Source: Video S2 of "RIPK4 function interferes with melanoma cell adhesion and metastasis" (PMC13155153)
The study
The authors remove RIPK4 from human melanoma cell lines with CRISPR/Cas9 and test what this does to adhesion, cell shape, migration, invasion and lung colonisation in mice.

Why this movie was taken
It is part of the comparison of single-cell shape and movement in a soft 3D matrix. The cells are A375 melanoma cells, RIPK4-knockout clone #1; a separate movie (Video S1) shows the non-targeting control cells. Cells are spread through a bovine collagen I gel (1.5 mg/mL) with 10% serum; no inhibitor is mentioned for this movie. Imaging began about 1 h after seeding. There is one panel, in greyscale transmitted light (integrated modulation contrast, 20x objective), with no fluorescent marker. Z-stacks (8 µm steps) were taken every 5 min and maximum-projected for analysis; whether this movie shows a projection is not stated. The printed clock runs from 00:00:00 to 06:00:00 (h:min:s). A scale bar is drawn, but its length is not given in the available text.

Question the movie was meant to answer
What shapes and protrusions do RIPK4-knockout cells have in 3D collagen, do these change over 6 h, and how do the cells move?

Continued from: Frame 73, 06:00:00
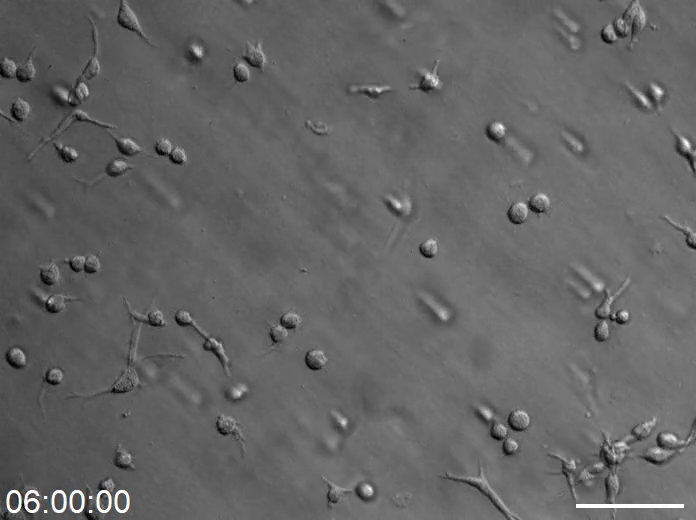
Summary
These RIPK4-knockout melanoma cells grip collagen through protrusions, pull, and let go; cortical contraction probably rounds them up between grips. At 00:00 most were round, smooth or knobbly, with a few tapered or spindle-shaped. During the first two hours, surfaces smoothed or roughened and tips came and went within minutes, while most bodies barely moved. The spindle above the lower-right cluster kept its axis for about an hour before retracting at 02:15-02:20. Between seventeen and twenty probable divisions occurred through 05:55, so many smooth spheres were mitotic rather than migratory. Some out-of-focus pairs later lay side by side again without dividing anew.

From about 03:00, longer processes became more common. The left-of-centre tailed cell moved into its process from 03:45, covered between two and three cell diameters by 05:30, then stalled. The lower-left cell branched by 03:55 and stayed anchored. The upper-central pair's leading cell put out its process from 03:45, advanced about two and a half diameters after 04:45, and lost its strand to its partner by 06:00. By then more cells were spindle-shaped or branched, but many remained round. The overall trend is gradual matrix engagement with repeated reversals.

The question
The movie answers this partly. Knockout cells are smooth and round, knobbly, tapered, spindle-shaped or branched, and individual cells switch between these forms. Comparing 00:00, 03:30, 04:45 and 06:00 shows a shift toward long and branched processes, without loss of the round population. Movement is mostly slow and intermittent: a process extends, the body moves into it, and the rear sometimes releases. The tailed cell and the upper-central leader between 03:45 and 06:00 show this best. No cell clearly sustains amoeboid travel. Blebs cannot be firmly separated from ruffles at this resolution and interval, and movement in depth is unmeasured. In the control movie (Video S1), more cells already look tapered or spiked at 00:00, and elongated and round cells also coexist at 06:00. That hints at slower early polarisation in the knockout field, but one field each, with possible differences in timing after seeding, cannot establish a RIPK4 effect.

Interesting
First, several daughter cells grew processes and separated after dividing: the tailed cell's two neighbours, born at 02:00, parted only after about three hours, whereas the top-right daughters of 03:20 became tall and pointed within about an hour. Mitotic exit may offer a fresh chance to polarise. I am moderately sure of the sequence, but not that division promotes it. Tracking divided and undivided cells with a cell-cycle reporter and labelled adhesions would test this.

Second, cells at upper left and beside the fan cell became linked by long processes. They may follow collagen aligned by a neighbour's pull, or touch directly. The links look convincing, though depth overlap is possible; their mechanism is a guess. Reflection imaging of fibres, membrane labels and laser cutting of a process could distinguish these.

Third, one small far-right cell was heavily knobbly until about 01:35, broke into lobes, gathered into a smooth bright sphere by about 03:00, and then hardly changed to 06:00, with a small round body beside it that was recognisable from about 00:20. Death with a leftover fragment is a likely reading, and an ordinary bleb is unlikely, but nothing here reports death and a quiet living cell is not excluded. Membrane, DNA and caspase reporters would help.

